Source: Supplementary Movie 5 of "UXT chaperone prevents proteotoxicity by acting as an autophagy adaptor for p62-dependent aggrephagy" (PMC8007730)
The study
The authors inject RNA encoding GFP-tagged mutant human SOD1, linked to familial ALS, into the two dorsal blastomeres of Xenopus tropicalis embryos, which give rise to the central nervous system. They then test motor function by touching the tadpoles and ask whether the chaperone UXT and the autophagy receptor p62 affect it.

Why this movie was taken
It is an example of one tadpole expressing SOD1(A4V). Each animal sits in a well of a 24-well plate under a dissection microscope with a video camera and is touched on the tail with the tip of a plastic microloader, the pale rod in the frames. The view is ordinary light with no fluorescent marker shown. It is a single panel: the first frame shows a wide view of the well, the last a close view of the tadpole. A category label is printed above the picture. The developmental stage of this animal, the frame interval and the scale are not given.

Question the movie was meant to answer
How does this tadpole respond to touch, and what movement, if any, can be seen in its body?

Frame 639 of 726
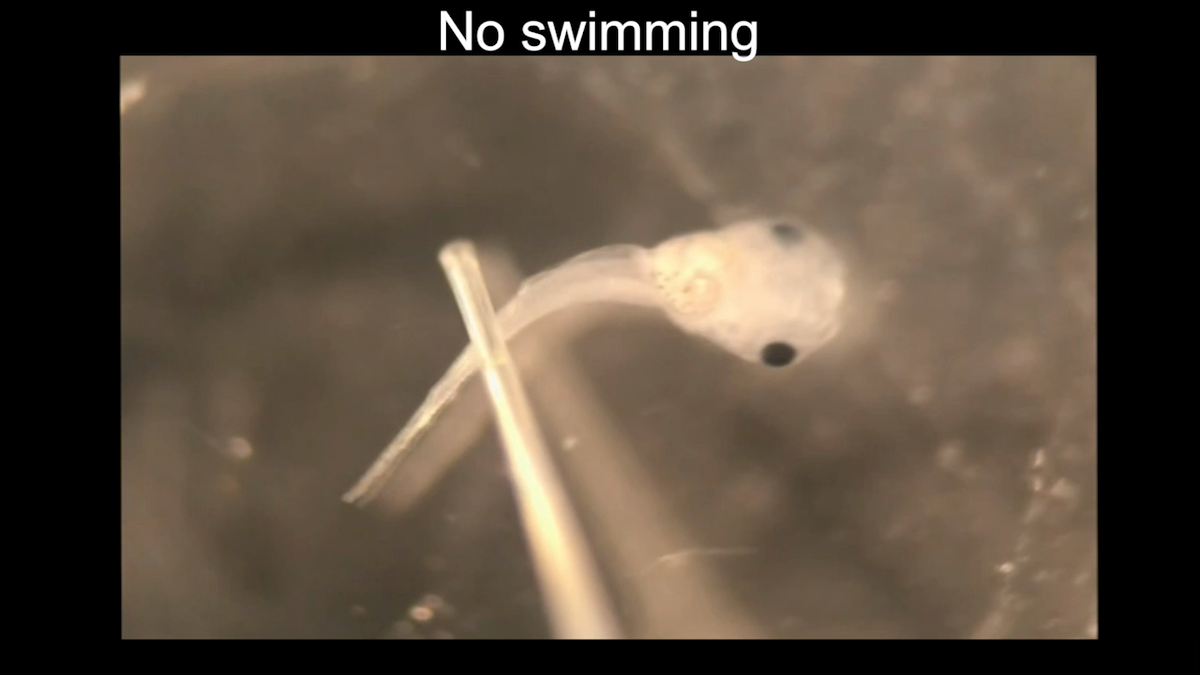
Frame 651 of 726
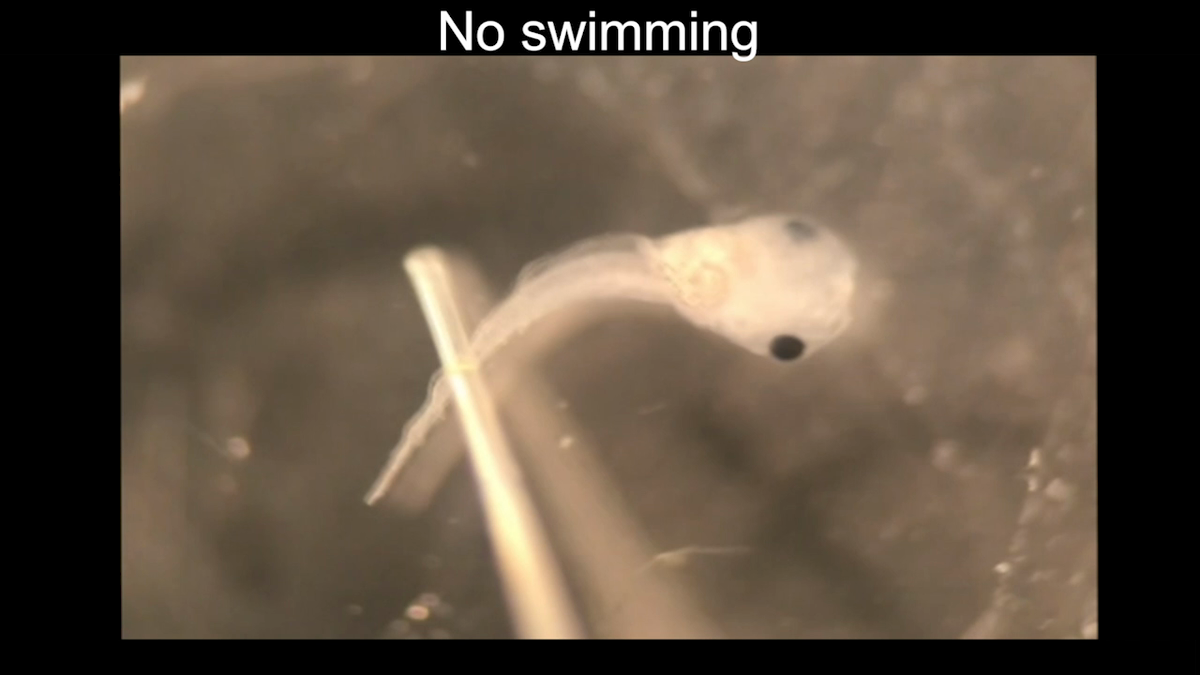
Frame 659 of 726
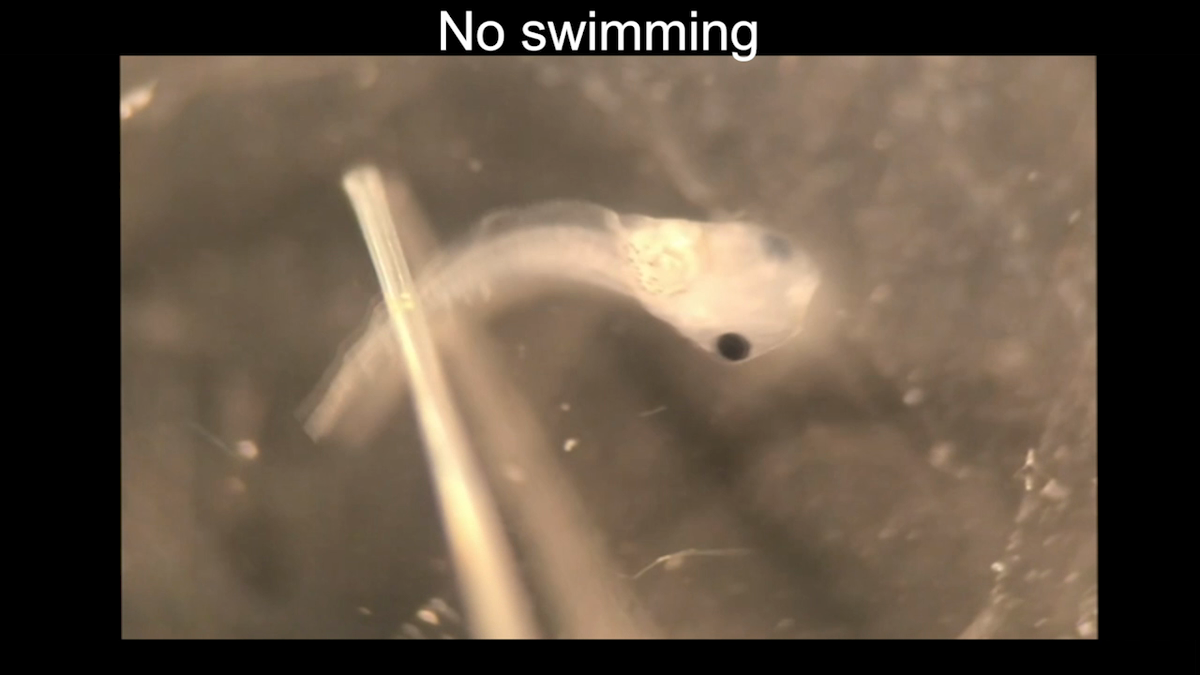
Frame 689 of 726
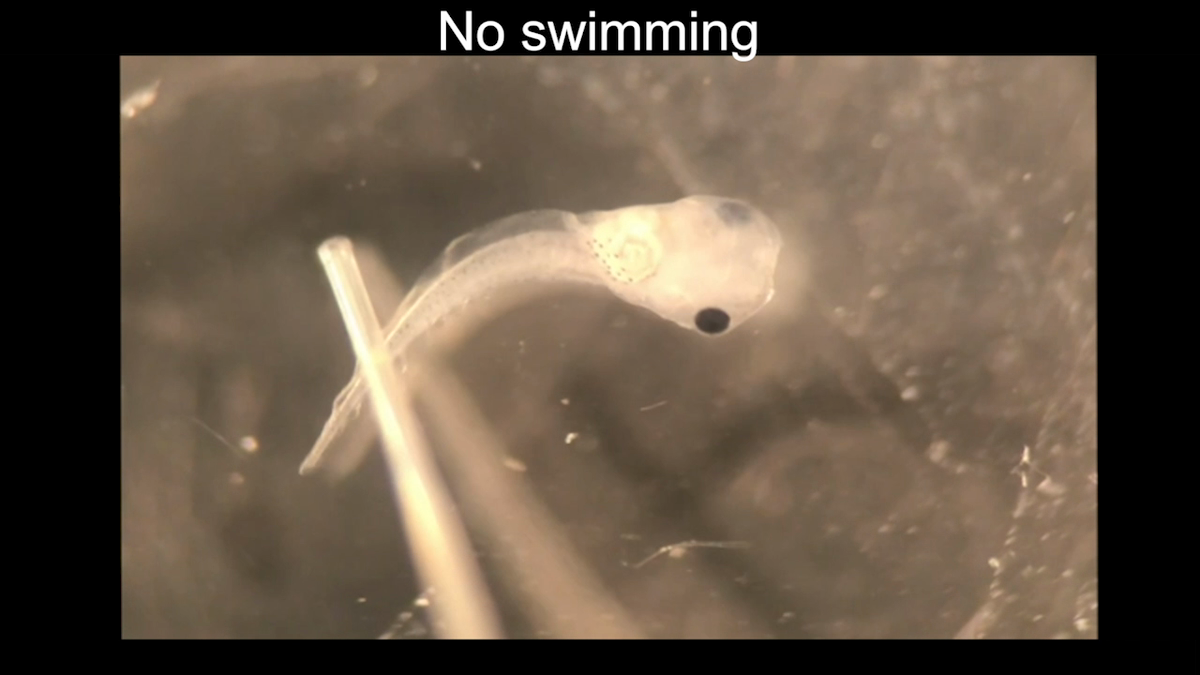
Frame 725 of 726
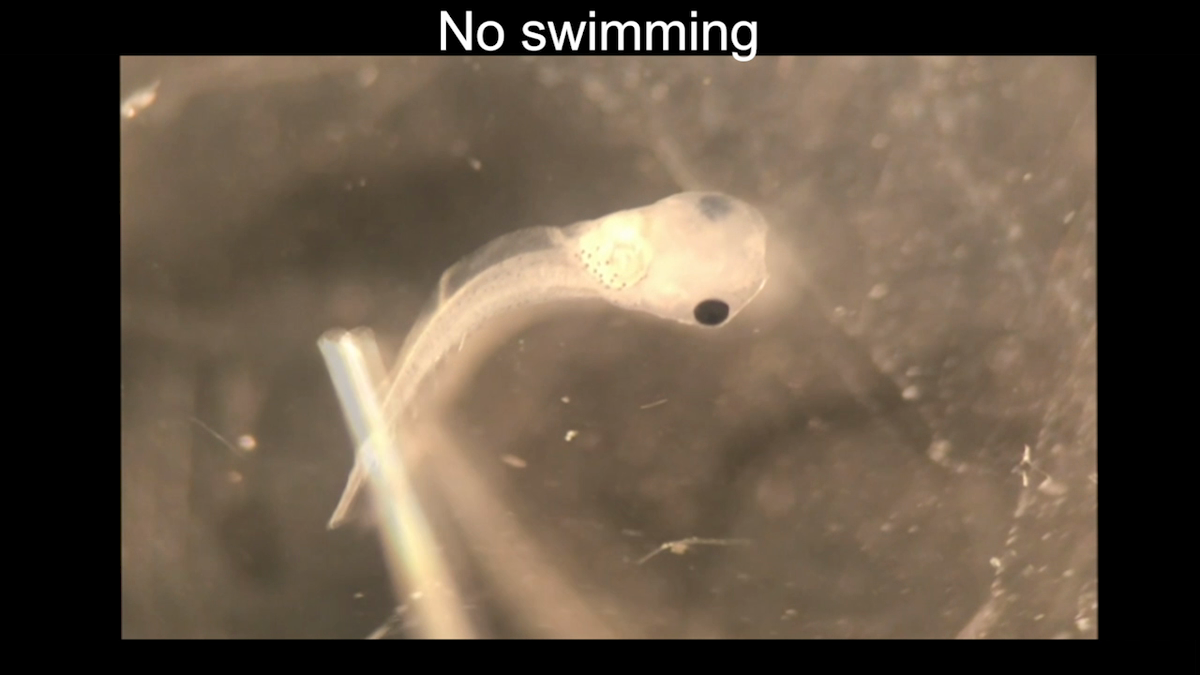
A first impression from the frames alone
The heart keeps a steady beat while the trunk and tail give no effective movement. Seen: two neighbouring patches brighten and dim in opposite phase about once per 10 frames, while the nearby head and gut do not, and the body moves only with the rod. Known: the heart makes its own rhythm, while swimming muscle needs motor neuron drive. Inference: the animal is alive, and the failure lies somewhere in the touch-to-swim chain, not in general death. The background mentions neither the heartbeat nor whether the non-responder was alive.

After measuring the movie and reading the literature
Tadpole that cannot swim still has a heartbeat
One tadpole carrying an ALS-linked protein does not swim away when touched, but two small spots just in front of its gut brighten and dim in turn about once every ten video frames, which is its beating heart, as the authors themselves state.

This tadpole does not swim away when touched, yet its heart beats. The first reader saw that correctly. It is also what the authors made the movie to show.

The evidence is one animal, about six beats. The heart cannot be checked in a second tadpole: the non-swimmer in Supplementary Movie 3 is the same recording, shifted by about 142 frames, and the others are too small in the frame. The frame interval is not given, so there is no heart rate to compare with a healthy animal, and "normal" is the authors' word.

With the head aligned across frames, two neighbouring patches just in front of the gut stand out from a quiet body. Each follows a single rhythm of 9.7-9.9 frames, which explains 94% of its trace in the steadiest stretch. Five intervals ran 9.4 to 10.1 frames. Of 826 other body patches and 1084 floor or edge patches, none matched the weaker heart patch in both size and regularity. Some came near on one measure alone: two floor or edge patches varied more but irregularly, and one body patch was regular but very faint. Head and gut carry a trace of the rhythm, about a tenth of the heart's. The patches alternate about 130 degrees apart, so "opposite phase" is approximate.

"The body moves only with the rod" needs correction. With the rod withdrawn, the animal still turned smoothly through about 63 degrees and drifted sideways (frames 313-343). There was no back-and-forth bending, so stirred water is enough to explain it (inference). Only alternate frames were available, and a very brief twitch could have been missed.

The reader's inference is sound for this animal: it is alive, and something between touch and swimming has failed. The supplement says it "has lost its ability to swim but is alive, which is evident from its normal heartbeat". The Results go further, stating normal cardiac function in all tadpoles and a defect "first in skeletal muscle". The movie does not test that. The RNA was aimed at the nervous system, aggregates are shown in motor neurons, and the heart makes its own rhythm (established knowledge). A spared heart is expected whether sensation, spinal cord, junction or trunk muscle has failed.

Paralysed fish larvae with beating hearts are familiar, as in the dusp27 mutant (PMC3917250). The observation is real, ordinary and already reported; only the measured trace is added. Mapping GFP in heart, cord and muscle, and stimulating tail muscle directly, would locate the fault.

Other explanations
1. Lamp flicker or exposure cycling: would appear across the field; 0 of 1084 floor or edge patches match. Under 0.01.
2. Registration error or rod movement: floor and edges do vary, two patches by more than B in amplitude, but irregularly (R2 up to 0.40). About 0.01.
3. Gill or mouth (buccal) pumping: rhythmic, but would be expected to move the mouth and throat more widely. The motion is confined to two patches beside the gut. The faint head and gut component (about a tenth of A) could be pulse, recoil or leftover motion. About 0.02.
4. For cause (untested): the heart is spared because the RNA was aimed at the nervous system and the heart has its own pacemaker, versus the paper's 'defect occurs first in skeletal muscle'. The movie cannot separate sensory, motor neuron, junction or muscle failure. I favour the first, about 0.8 (inference).

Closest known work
Nearest is the source, PMC8007730 (opened, Results and keyword passages): same animal and same conclusion, in words only. What is left as new is a measured trace.
PMC3917250 (opened, keyword passages): zebrafish dusp27 mutants nearly paralysed with poor touch response but beating hearts (147 against 167 beats per minute). Same dissociation; different animal, cause in muscle, rate measured.
PMC6357263 (opened, keyword passages): mutant SOD1 zebrafish with impaired movement and motor axon defects; no heart passage matched.
PMC3506515 (opened, keyword passages): G93A-SOD1 zebrafish; only references matched heart terms.
PMC11406323 (opened, keyword passages): heart beats counted by eye in X. laevis tadpoles, stages 40-47; no SOD1.

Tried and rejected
Whole-field brightness as a source of rhythm. Control patches: selected, 150 random, then a grid of 1910. Repeat in Movie 3: same recording. Heart in Movie 4 or in the swimmers of Movie 3: too small. Beats per minute: no frame interval. Hidden active tail flicks: only drift, turning and slow shape change seen, but odd frames were not decoded, so a one-frame twitch could be missed. MS-222 in Xenopus (PMC4077833) and immotile zebrafish (PMC4814503) were opened for a heart comparison; neither gave one.

